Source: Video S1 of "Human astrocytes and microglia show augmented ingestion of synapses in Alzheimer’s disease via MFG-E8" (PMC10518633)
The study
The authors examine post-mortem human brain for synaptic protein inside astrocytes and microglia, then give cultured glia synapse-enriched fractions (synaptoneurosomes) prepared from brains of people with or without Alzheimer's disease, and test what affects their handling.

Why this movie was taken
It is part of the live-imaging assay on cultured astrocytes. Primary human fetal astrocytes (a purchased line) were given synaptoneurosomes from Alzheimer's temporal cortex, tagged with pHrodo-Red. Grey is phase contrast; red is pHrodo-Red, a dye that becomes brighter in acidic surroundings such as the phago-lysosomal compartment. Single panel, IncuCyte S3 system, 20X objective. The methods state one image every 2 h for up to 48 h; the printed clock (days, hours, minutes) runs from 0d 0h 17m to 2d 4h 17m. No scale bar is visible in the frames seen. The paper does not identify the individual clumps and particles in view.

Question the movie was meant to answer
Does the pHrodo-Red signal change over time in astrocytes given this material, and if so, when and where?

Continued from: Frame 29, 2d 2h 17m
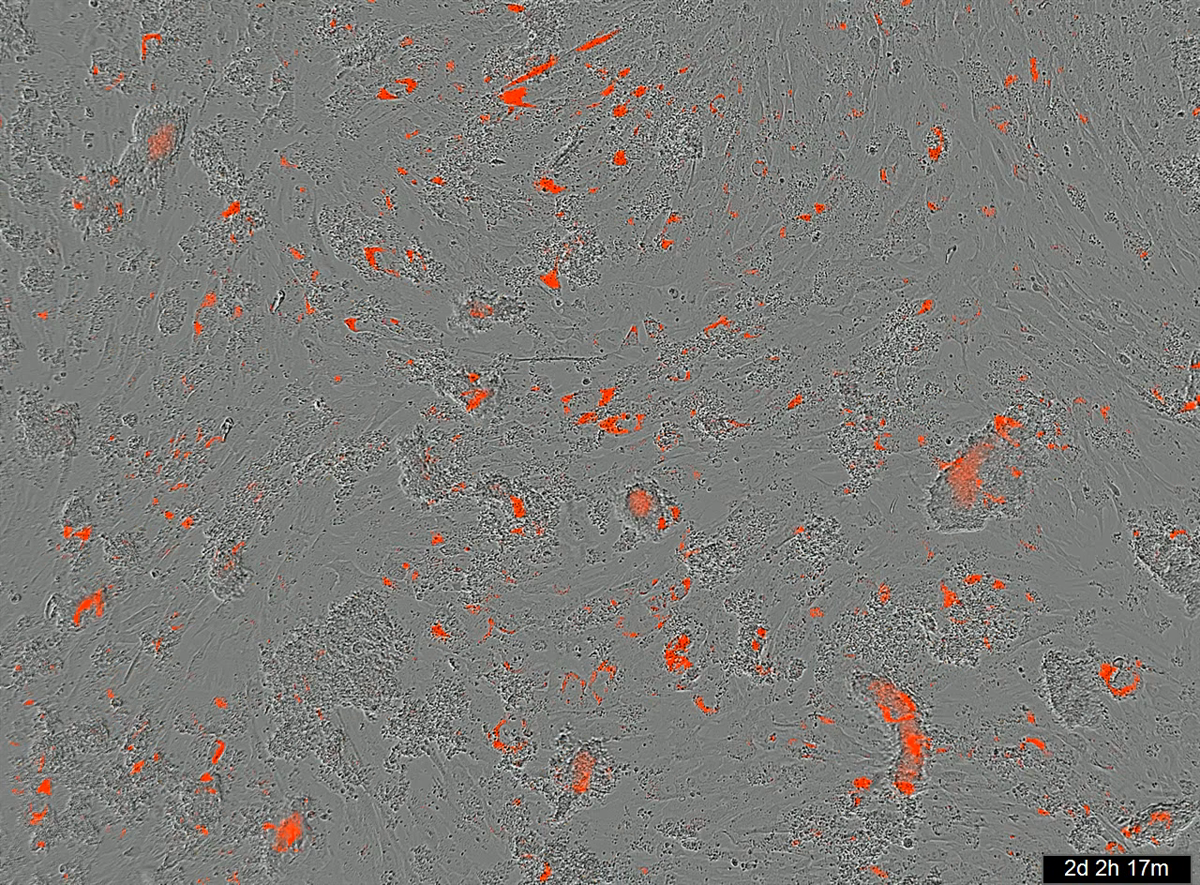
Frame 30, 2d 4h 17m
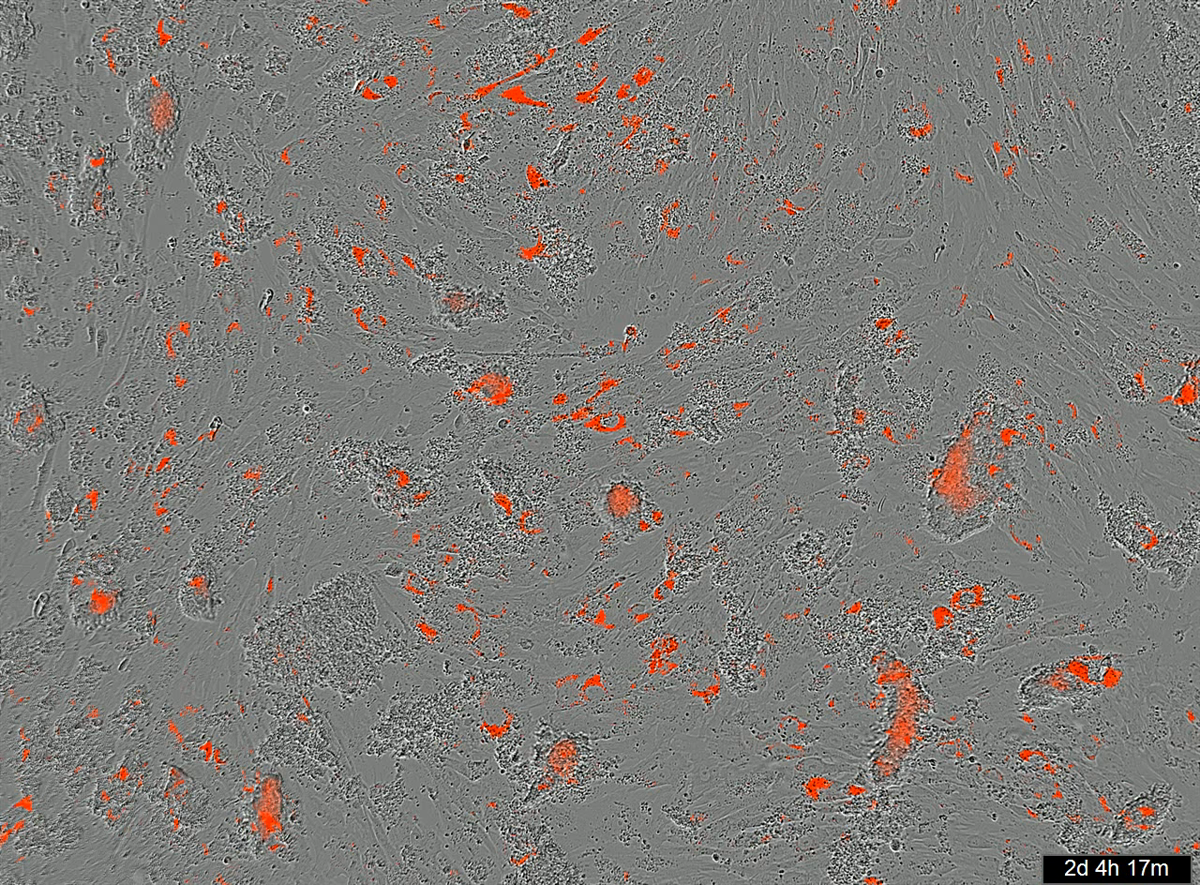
By the end of the recording, the astrocytes hold more acidified Alzheimer's-derived material than at any earlier time, in many perinuclear-looking deposits. The area lit by pHrodo rises by about a third in these two hours, partly because focus is sharper. The closed ring right of centre keeps its clear oval. Lower down, thin arcs in spread cells have thickened into wedges or curved around oval spaces, as expected if phago-lysosomes shift beside nuclei. The tall clump's lower part now glows broadly, where there were only spots.

The far-right clump has narrowed, and the ring at its edge has flattened into two bright bodies on either side of a refractile one, with fainter signal now in the clump itself, so a loaded cell was probably compressed against it or drawn in. The arched band left of the mound has condensed to a core. Near the left edge, a previously almost unlit clump compacts and gains weak signal, which could be new acidification or crowding. The long column loses its upper ring and becomes more diffuse, with no proof of digestion.

The mound stays almost unlit, about 1% of its area against nearly 5% around it. Over two days the signal kept rising: well over half of the final lit area appeared after 32 hours, beneath constant redistribution, while much material stayed unacidified and clearance was not demonstrated.

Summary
Fetal astrocytes lie beneath and among clumps of added Alzheimer's-derived synaptoneurosomes, absent from the same layer just before addition. Astrocytes are known from other work to engulf synaptic debris and acidify it as phagosomes fuse with lysosomes, and pHrodo reports that acidification. At 17 minutes nearly all the material was unlit, apart from four partly lit clumps. Scattered puncta were present by 4 to 8 hours, clusters and streaks by 16, and larger patches by 23 to 30. Arcs and rings appeared from 22 hours and, from about 32, increasingly curved around clear ovals, probably as phago-lysosomes gathered beside nuclei. Meanwhile loose mats drew into compact clumps, probably through cell traction, and deposits repeatedly formed, split and moved.

Loading continued beneath this rearrangement. In the strip of culture visible at every time point, the lit area was about 0.3% at 23 hours, 0.9% at 30, 1.9% at 38 and 4.8% at 52. Frames of similar sharpness at 32 and 52 hours still differ about threefold, so focus does not explain the rise. Local losses were seen, but digestion was not demonstrated; in other work astrocytes store ingested amyloid-beta aggregates and degrade them slowly (PMC4865996).

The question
Yes, pHrodo signal changes: it increases through the whole two days, with brief plateaus and most of the rise after 30 hours, and no final plateau. A slow rise without an early peak fits other work in which cultured mouse astrocytes took up pHrodo-labelled synaptosomes slowly over 24 hours, while microglial signal peaked within 4 to 6 hours (PMC8304827). The signal appears in parts of clumps, at their edges and along elongated astrocytes, later around nucleus-like ovals.

The movie answers clearly that signal rises and when, but only partly where. The stage moved sideways several times, though about half the field stayed in view throughout, and phase contrast cannot prove that signal is intracellular. The matching control-brain film also rises slowly, to about half the final lit area. That is one well each, with unequal clumps, so it does not establish an Alzheimer's-specific effect, and without an uptake inhibitor neither film shows mechanism.

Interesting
1. The large mound stayed almost unlit (about 1% of its area at the end, against nearly 5% around it) while many smaller clumps acquired signal. Packing may limit astrocyte access, or its material may be poorly labelled. The observation is firm, the cause uncertain. Size-sorted aggregates, uniformly labelled with an added pH-insensitive dye, would separate these.

2. Some compact clumps carry a diffuse central glow, unlike the discrete arcs in spread cells. This could be loaded cells buried within, out-of-focus signal, residual dye, or extracellular acid pockets, as macrophages make around large aggregates (PMC4813320). The brightest such core fell after 17 minutes but ended much larger and brighter than it began, so residual dye alone does not explain it. Confidence in extracellular pockets is low. Confocal imaging with membrane and lysosome markers, with and without bafilomycin, would help.

3. Mats became compact clumps, and lit deposits moved with them. Astrocytes probably pull material together before or during uptake. In a companion film of sparse microglia, settled synaptic material between cells stayed as scattered grains, which favours traction over passive aggregation, though conditions differ; confidence is moderate. Blebbistatin and cell-free wells would test contraction, and tracking labelled astrocytes in a fixed field would show whether compaction precedes acidification.

